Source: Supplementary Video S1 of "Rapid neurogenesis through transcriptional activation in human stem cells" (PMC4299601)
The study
The authors put a doxycycline-inducible cassette for two transcription factors, Neurogenin-1 and Neurogenin-2 (mouse genes), into human PGP1 induced pluripotent stem cells ("iNGN" cells). They switch it on and follow cell shape, gene expression and electrical activity over days.

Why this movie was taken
It is part of the basic description of the induced cells, a representative live recording from day 2 to day 4 of induction. Cells were plated in a glass-bottom dish and given doxycycline in mTeSR stem cell medium for 48 h, then imaged every 15 min for 48 h at 37°C and 5% CO2. Single greyscale transmitted-light view (it looks like phase contrast); no fluorescent marker. Frames were processed with ImageJ Auto Contrast, so overall brightness changes may not be biological. No clock or scale bar is visible in the two frames checked. Unsure: the file has about 259 distinct frames, more than the roughly 193 expected, and it is not stated whether field and magnification stay the same throughout.

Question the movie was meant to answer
How do the shape, processes, movement and division of the cells change, if at all, between day 2 and day 4 of induction?

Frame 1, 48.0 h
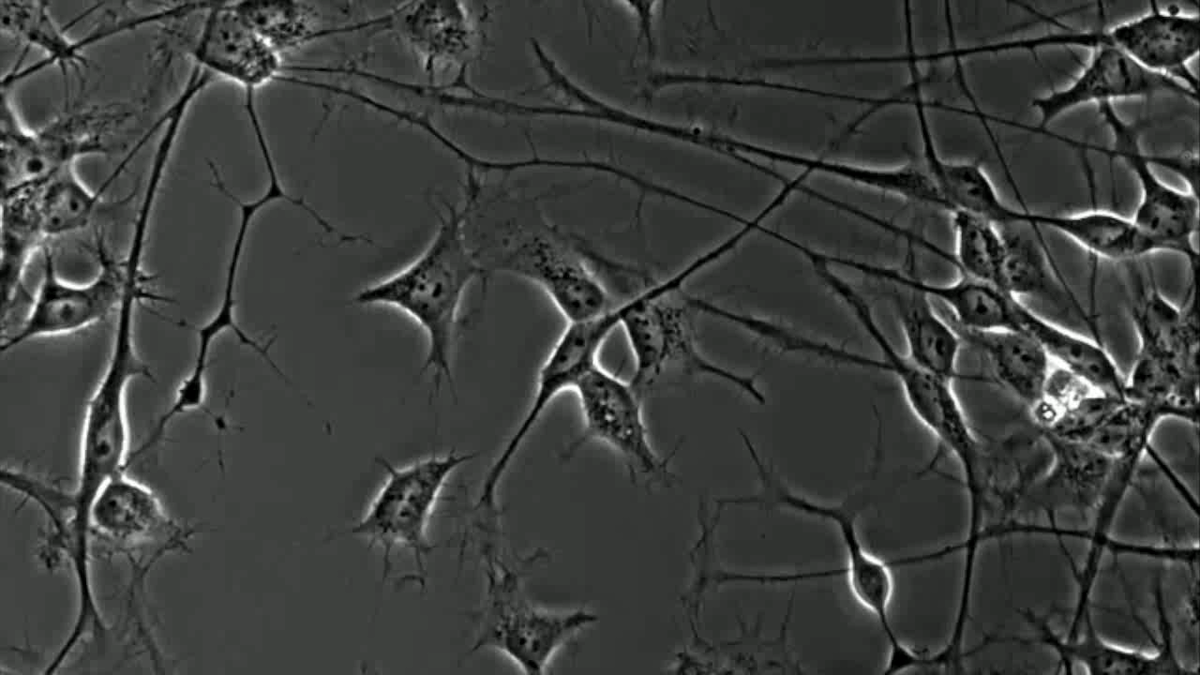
These are human iPSCs carrying doxycycline-inducible Neurogenin-1 and -2, proneural bHLH transcription factors. In the embryo, such factors pair with E proteins, switch on downstream neuronal genes such as NeuroD family members, and push progenitors out of the cell cycle. Here doxycycline forces that programme in stem cell medium, so the transgenes rather than added neural growth factors should be driving fate. The recording asks how far shape, process growth, movement and division change over the next two days.

At 48 h of induction the cells have already left the pluripotent form: instead of compact epithelial colonies, they are mostly separate or loosely clustered, and many have drawn into spindles with long, thin processes at one or both poles. Several processes span many cell-body lengths and cross neighbours, probably supported by bundled microtubules. The population is not synchronous, since flatter, multipolar cells with short spiky protrusions, probably actin-rich filopodia, lie among the bipolar ones. Nuclei with dark nucleoli are visible in many cells, and I see no clear mitotic figure, though one frame cannot show that division has stopped. A refractile, vesiculated body in the densest cluster is probably a dying cell or its remains. Shape alone suggests immature neurons; it says nothing yet about excitability or synapses.

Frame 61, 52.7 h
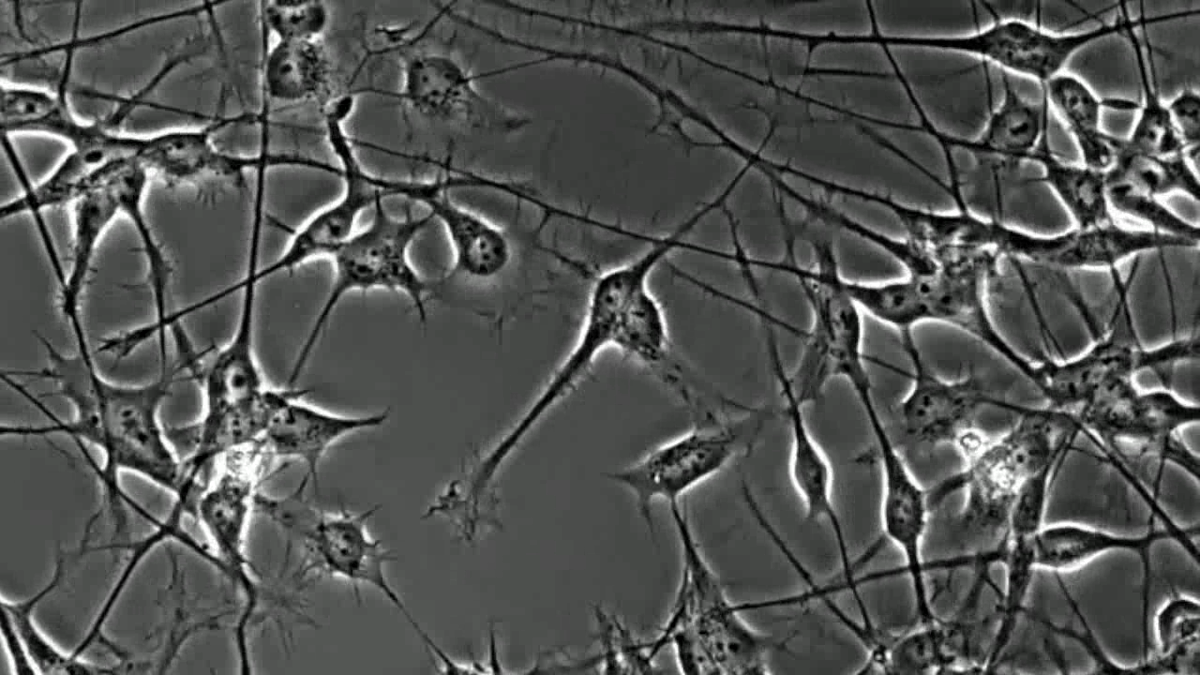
Over these 4.7 h the cells behave like migrating, polarising immature neurons: they move and remodel processes much faster than they change overall form. Somata glide past one another, and cells that began apart form a new cluster around the long processes on the left. Movement along those processes suggests contact guidance, with actomyosin and microtubule motors probably pulling the nucleus forward.

Processes are not yet stable. At the centre two somata come to abut; the process below them shortens around 51 h, then extends over several cell-body lengths by about 52.7 h, ending in a splayed growth cone. Actin-driven protrusion probably steers this tip while microtubules consolidate the shaft. Flat, spiky multipolar cells persist, so maturation remains uneven.

A second refractile body appears on the left by 48.6 h, caught on a thin branched process, and remains bright and vesiculated among the cells gathering there, so settled debris or a dying cell fits best. Beside it a soma rounds at 49.6 h and is drawn out again by 49.9 h, still single and with a visible nucleus. Rounding in these mobile cells therefore need not mean mitosis. I see no division here, though brief mitoses could be missed.

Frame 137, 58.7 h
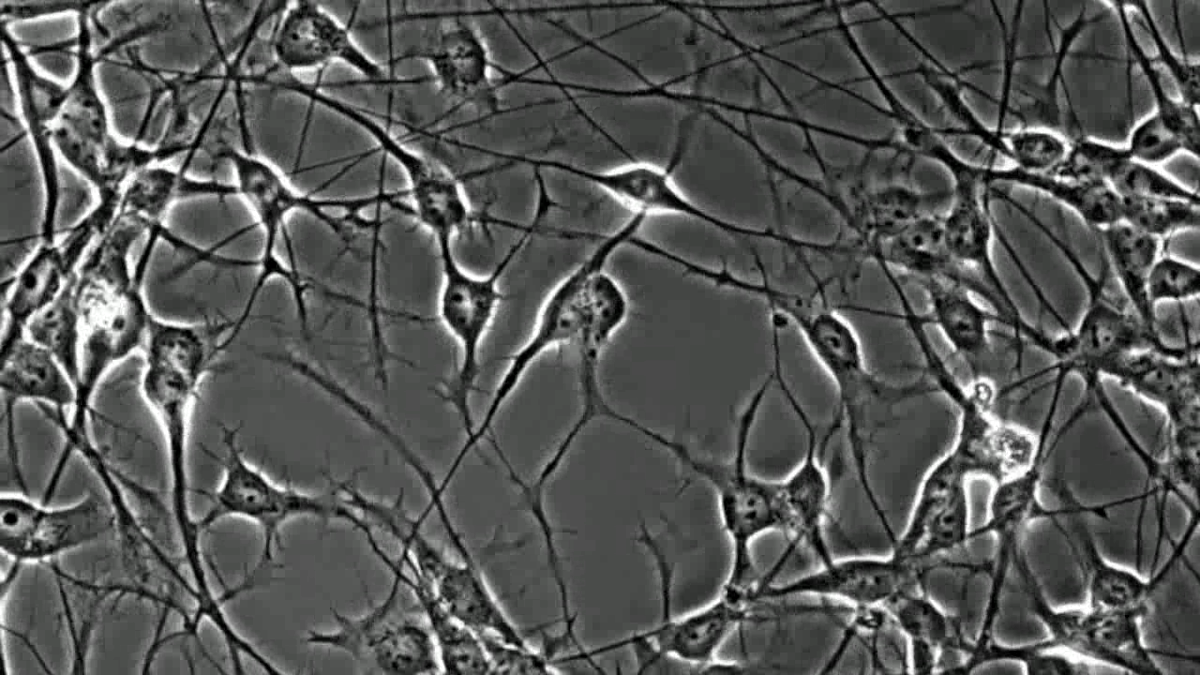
The population still contains dividing cells, while most immature neurons keep migrating and building a denser neurite network. At the left edge a soma rounds up into a bright sphere at 56.7-57.0 h, becomes two blebbing lobes at 57.3 h and two abutting rounded daughters at 57.6 h, and has flattened by 57.9 h. Rounding, bilobed cleavage and respreading within about an hour fit mitosis and cytokinesis rather than death or detachment. So cell-cycle exit is not complete at this stage; this cell may have responded late or weakly to the transgenes.

A bipolar soma in the upper field glides along a long process from about 55.7 h, as expected if bundled neurites serve as tracks. The lower process of one of the two central abutting somata thins to a beaded strand near 54.7 h, is shorter with a splayed tip at 55.7 h, then regrows to reach cells below. From about 57.7 h its partner develops a branched lower arbour. Growth cones are probably testing adhesion, with microtubules stabilising the branches that hold; contact alone does not show synapses.

The left refractile body travels with neighbouring somata, so it is probably adherent or engulfed debris rather than a fixed corpse.

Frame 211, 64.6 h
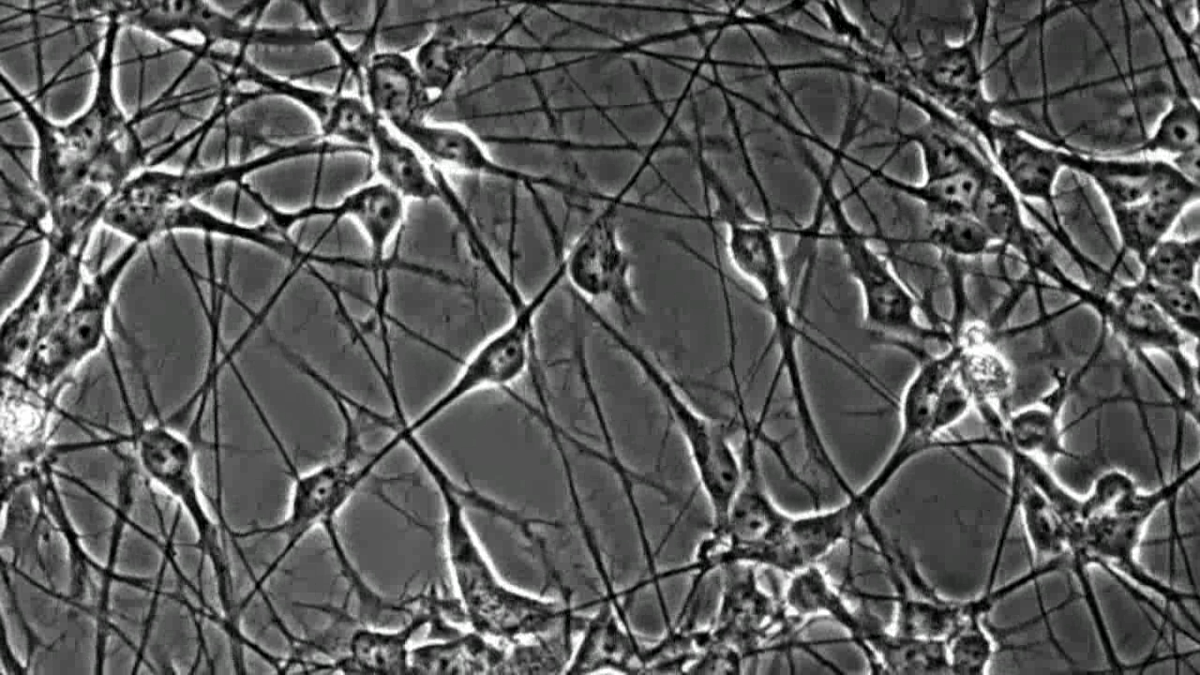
The immature neurons are filling the open substrate with neurites while their somata keep shifting. By 64.6 h long, thin, straight processes cross the formerly bare central area. Thicker cords between clusters suggest that neurites are bundling, probably through adhesion molecules and tension.

Soma movement looks saltatory. After about 60.7 h one of the central abutting cells appears to slip out along its lower process; by 61.7 h it is a slim spindle there and shifts little afterwards. Its partner flattens briefly, then becomes compact again. This fits nuclear translocation into a leading process, although crossings make identity uncertain. Two joined cells on the left also part by 60.7 h, but without prior rounding this looks like separation, not cytokinesis.

Form remains reversible: a spiky multipolar cell at lower left elongates, contracts into a compact body with radial filopodia at 63.6 h, then aligns with a long neurite by 64.6 h. Two other somata round up without a visible second cell. One at lower centre is rounded from about 60.0 h, brightest at 60.6 h, still a single round body at 61.3 h and lost among flat neighbours by 61.7 h. Another at upper left is a bright ring only at 63.3 h and a single nucleated soma by 63.6 h. Temporary loss of adhesion during movement fits both better than mitosis.

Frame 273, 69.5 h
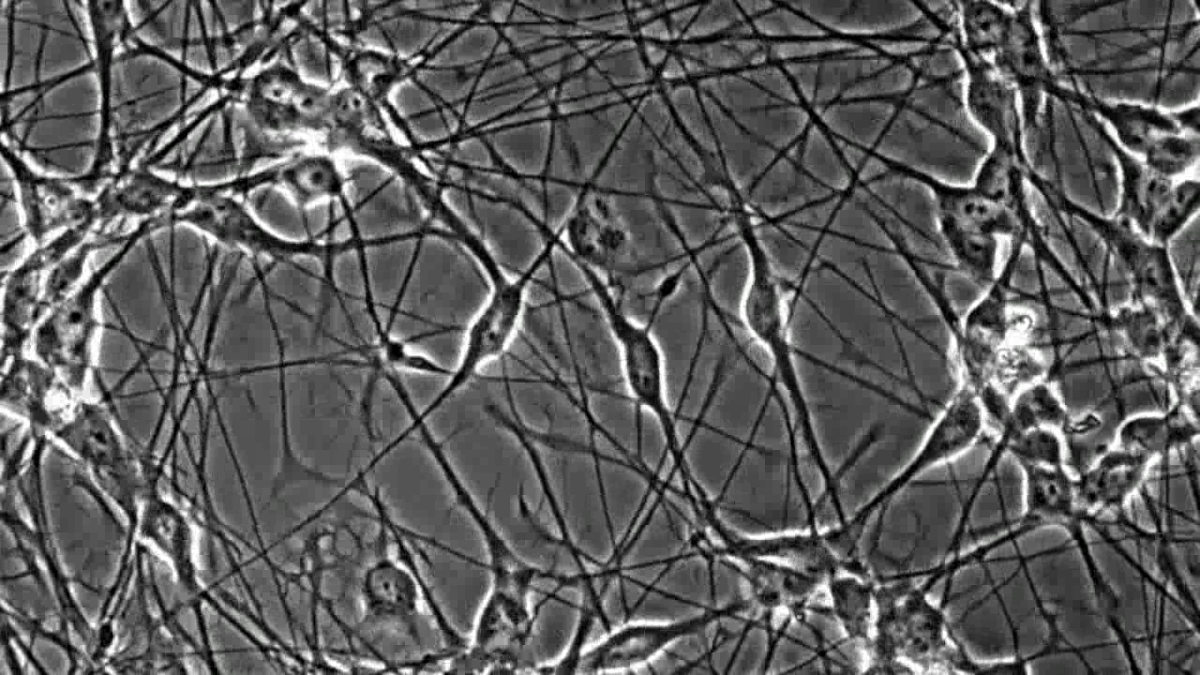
The immature neurons now pair two behaviours: somata gather into clusters joined by neurite cords, while single cells still travel between them. Division also continues. Above the upper-left group a flat soma rounds into a bright sphere at 65.4 h and stays so until about 66.0 h. Two rounded bodies lie side by side in its place at 66.3-66.6 h and are no longer rounded by 67.1 h. This sequence fits mitosis, so a minority of cells has not left the cell cycle.

Below, several somata draw into a tighter group; one first stretches downward around 66.2 h, then turns back and joins it by 69.5 h. Adhesion and neurite tension could both pull cells together.

Movement remains saltatory and reversible. The central spindle near the lower cluster slides up its process mainly from 64.6 to 67.0 h, then barely shifts, as expected if its nucleus advances in bursts. Compact dark swellings with short tails, seen on neurites at 67.0 and 69.5 h, are probably growth cones using existing fibres as tracks, though cell fragments are possible. The lower-left multipolar cell leaves its long neurite and is rounder by 69.5 h, beside flat ring-like structures that could be ruffles, vacuoles or early degeneration.

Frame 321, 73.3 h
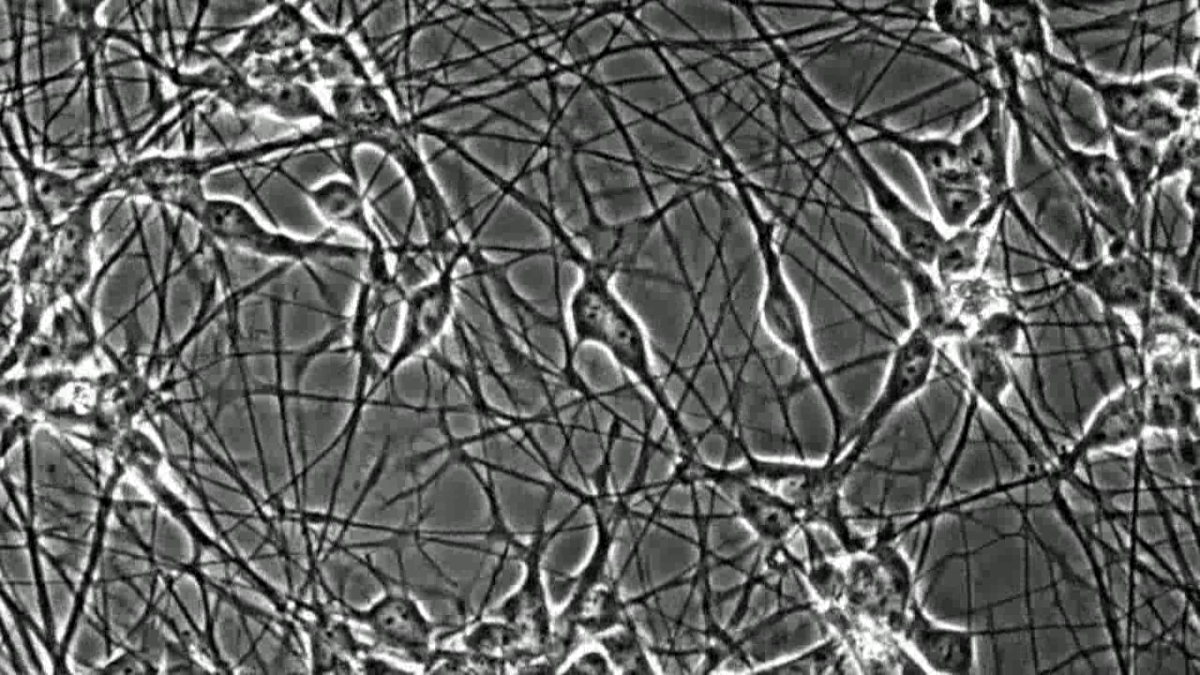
The immature neurons keep adding fine neurites and consolidating into hubs, while their somata still rearrange. By 73.3 h thin processes criss-cross and branch through the formerly open left-centre ground, faster than cell bodies are moving into it, so process outgrowth now dominates.

The flat, granular cell above the central spindle narrows by 70.1 h, elongates by 70.7 h and slides down against the spindle by 71.4 h. One broader soma is clear there at 73.3 h, probably through overlap or sliding; I cannot assign it. This fits cortical contraction and nuclear advance along a shared process.

At right, somata crowd around the refractile mass while its smaller ring-like body moves away from it and persists, indistinct only briefly near 73.3 h; it behaves like debris carried by neighbouring cells. More refractile material enters with the lower cluster from about 70.7 h, at least partly because the whole field drifts slowly.

The lower-left rounded cell now looks intact within the bottom chain and its flat rings vanish by 70.1 h, weakening my suggestion of degeneration. I see no convincing division in this interval.

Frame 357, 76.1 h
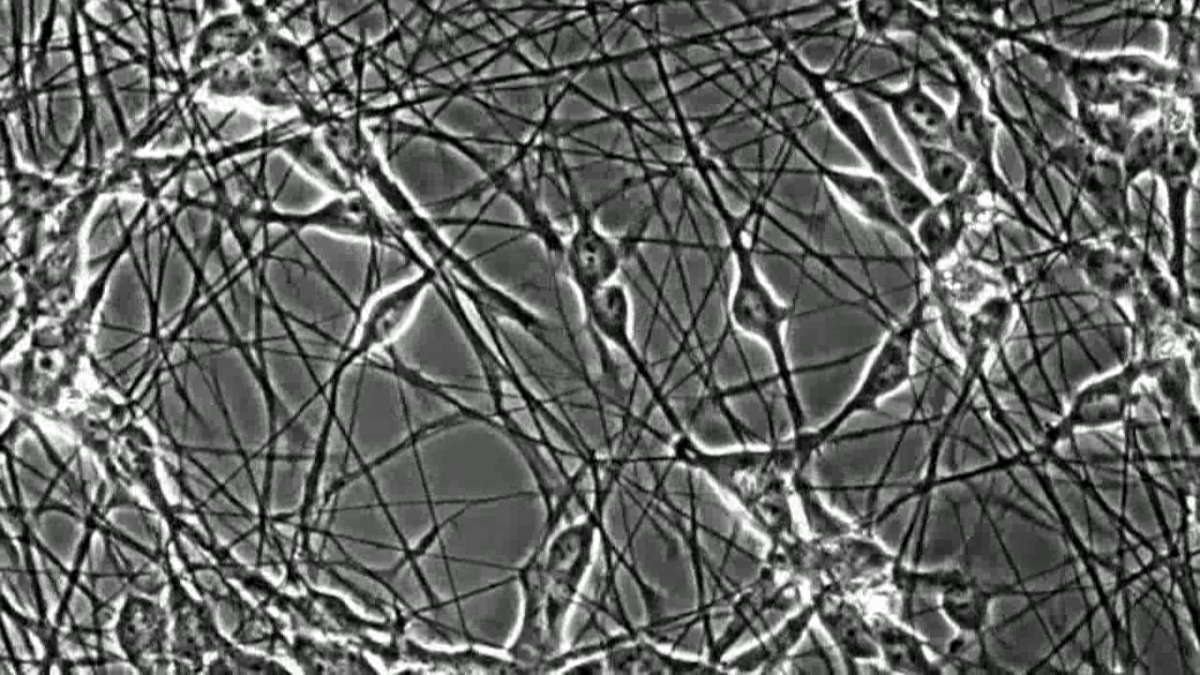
The immature neurons now remodel by pulling and sliding as well as outgrowth. The finely branched left-centre ground opens into a rounded bare patch by about 75.2 h, while straighter neurites persist around it. Weak branches have probably retracted or zipped into bundles: in cultured olfactory axons, zippering is set by the balance of axon adhesion and tension (PMC5478281). My earlier emphasis on outgrowth no longer holds there.

Somata still use neurites as tracks. At upper left, a bipolar cell glides steadily along its process toward the junction with the diagonal cord, while below centre an elongated soma emerges from the bottom chain between 74.7 and 75.2 h, then moves little. That burst fits nucleokinesis. A thick process beside the diagonal cord extends toward the central spindle, reaching a blunt tip by 76.1 h.

The central spindle resolves into two somata, side by side from about 74.1 h and in tandem by 75.8 h. Without prior rounding, this supports the overlap I suggested earlier over cytokinesis. In the lower cluster one soma gains a bright halo at 74.7 h yet keeps what looks like a nucleus, and is flat again by 75.0 h. With no second cell in its place, brief detachment or rounding fits better than division.

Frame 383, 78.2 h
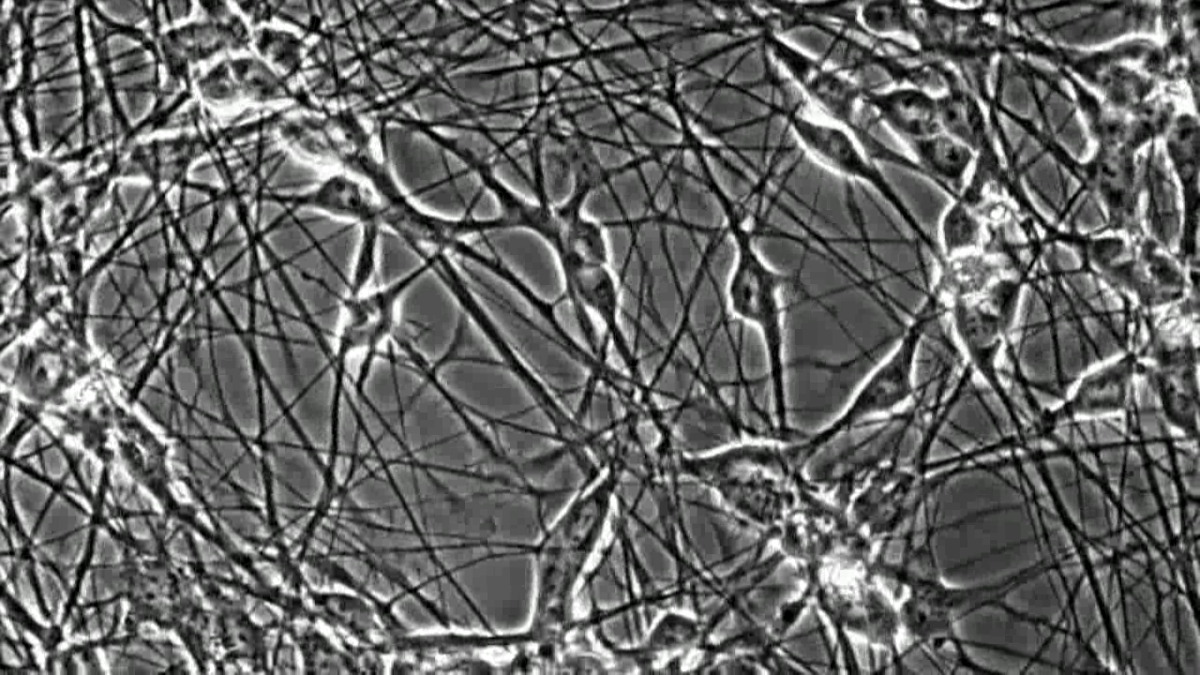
The immature neurons are rerouting and re-tensioning the network, with cell contacts changing faster than cell number. The thick, blunt-tipped process beside the diagonal cord broadens into a frilled front and reaches the central tandem pair by about 76.4-76.7 h. From about 77.1 h a thick strand links the upper-left cells to the pair, while the broad front itself is gone. A growth-cone-like advance probably made the contact, which then narrowed under tension. Below the junction, the bipolar cell keeps its form until about 77.1 h, then becomes multipolar. By 77.8 h a stout upward process ties it to the soma above, a reversible polarity switch probably driven by actin protrusion and changed adhesion.

At upper right, a spindle-shaped soma moves away from the refractile mass, mostly after 77.4 h, trailing a long straight process, which fits nucleokinesis.

Fine neurites recross much of the rounded bare patch from about 77.1 h, so its clearing was temporary. The ring-like body stays by the right refractile mass, as expected of debris that its neighbours hold but do not quickly clear. I see no convincing division in this interval.

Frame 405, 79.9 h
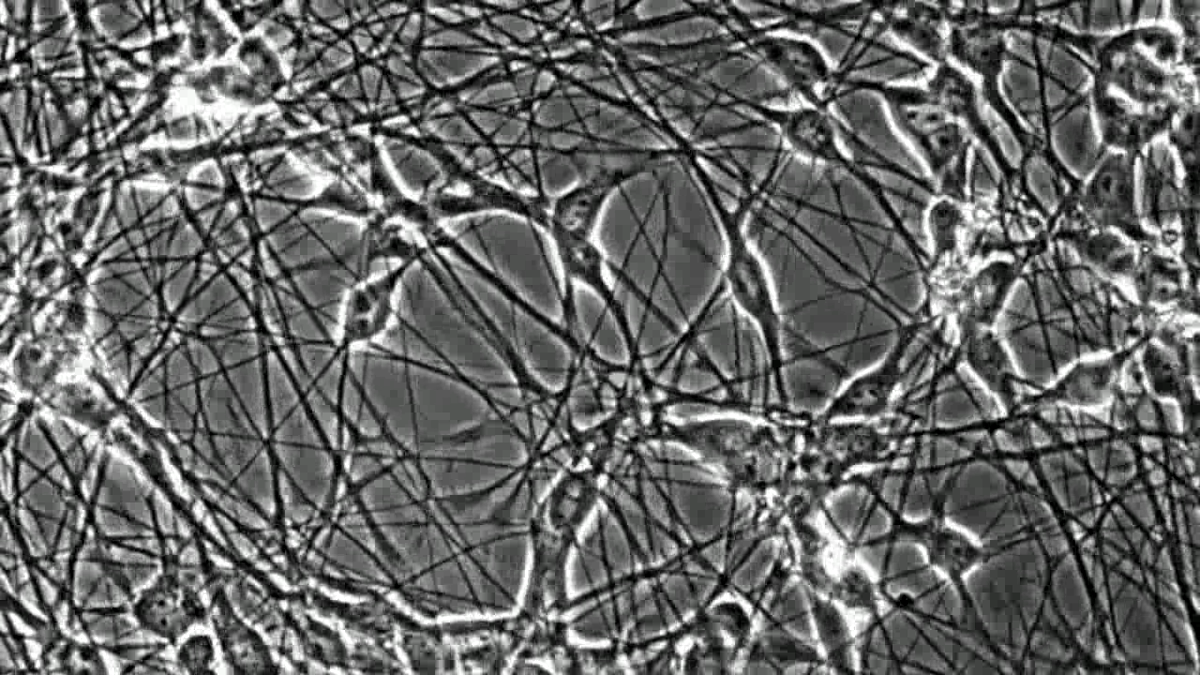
The immature neurons are breaking up and rebuilding cell groups, so clustering remains reversible. One soma at the right edge of the lower cluster pulls free of the refractile mass from about 78.5 to 79.3 h and extends several processes into open ground, becoming clearly multipolar by 79.9 h. Growth cones probably pull it outward as adhesion to the cluster weakens. Other somata there crowd upward beneath the horizontal cord, leaving a smaller refractile mass below them.

Below the upper-left junction, the multipolar cell loses its stout vertical tie. It sends a short, blunt process sideways around 78.7–79.3 h, then draws into an elongated form angled toward the junction by 79.6 h, while a second soma appears just above it. Its polarity is thus still labile.

The spindle leaving the right refractile mass stalls and broadens by 79.9 h, a likely pause in saltatory migration. The soma above the bottom chain concentrates at its upper end over a narrow trailing process, consistent with nuclear advance. I see no convincing division.

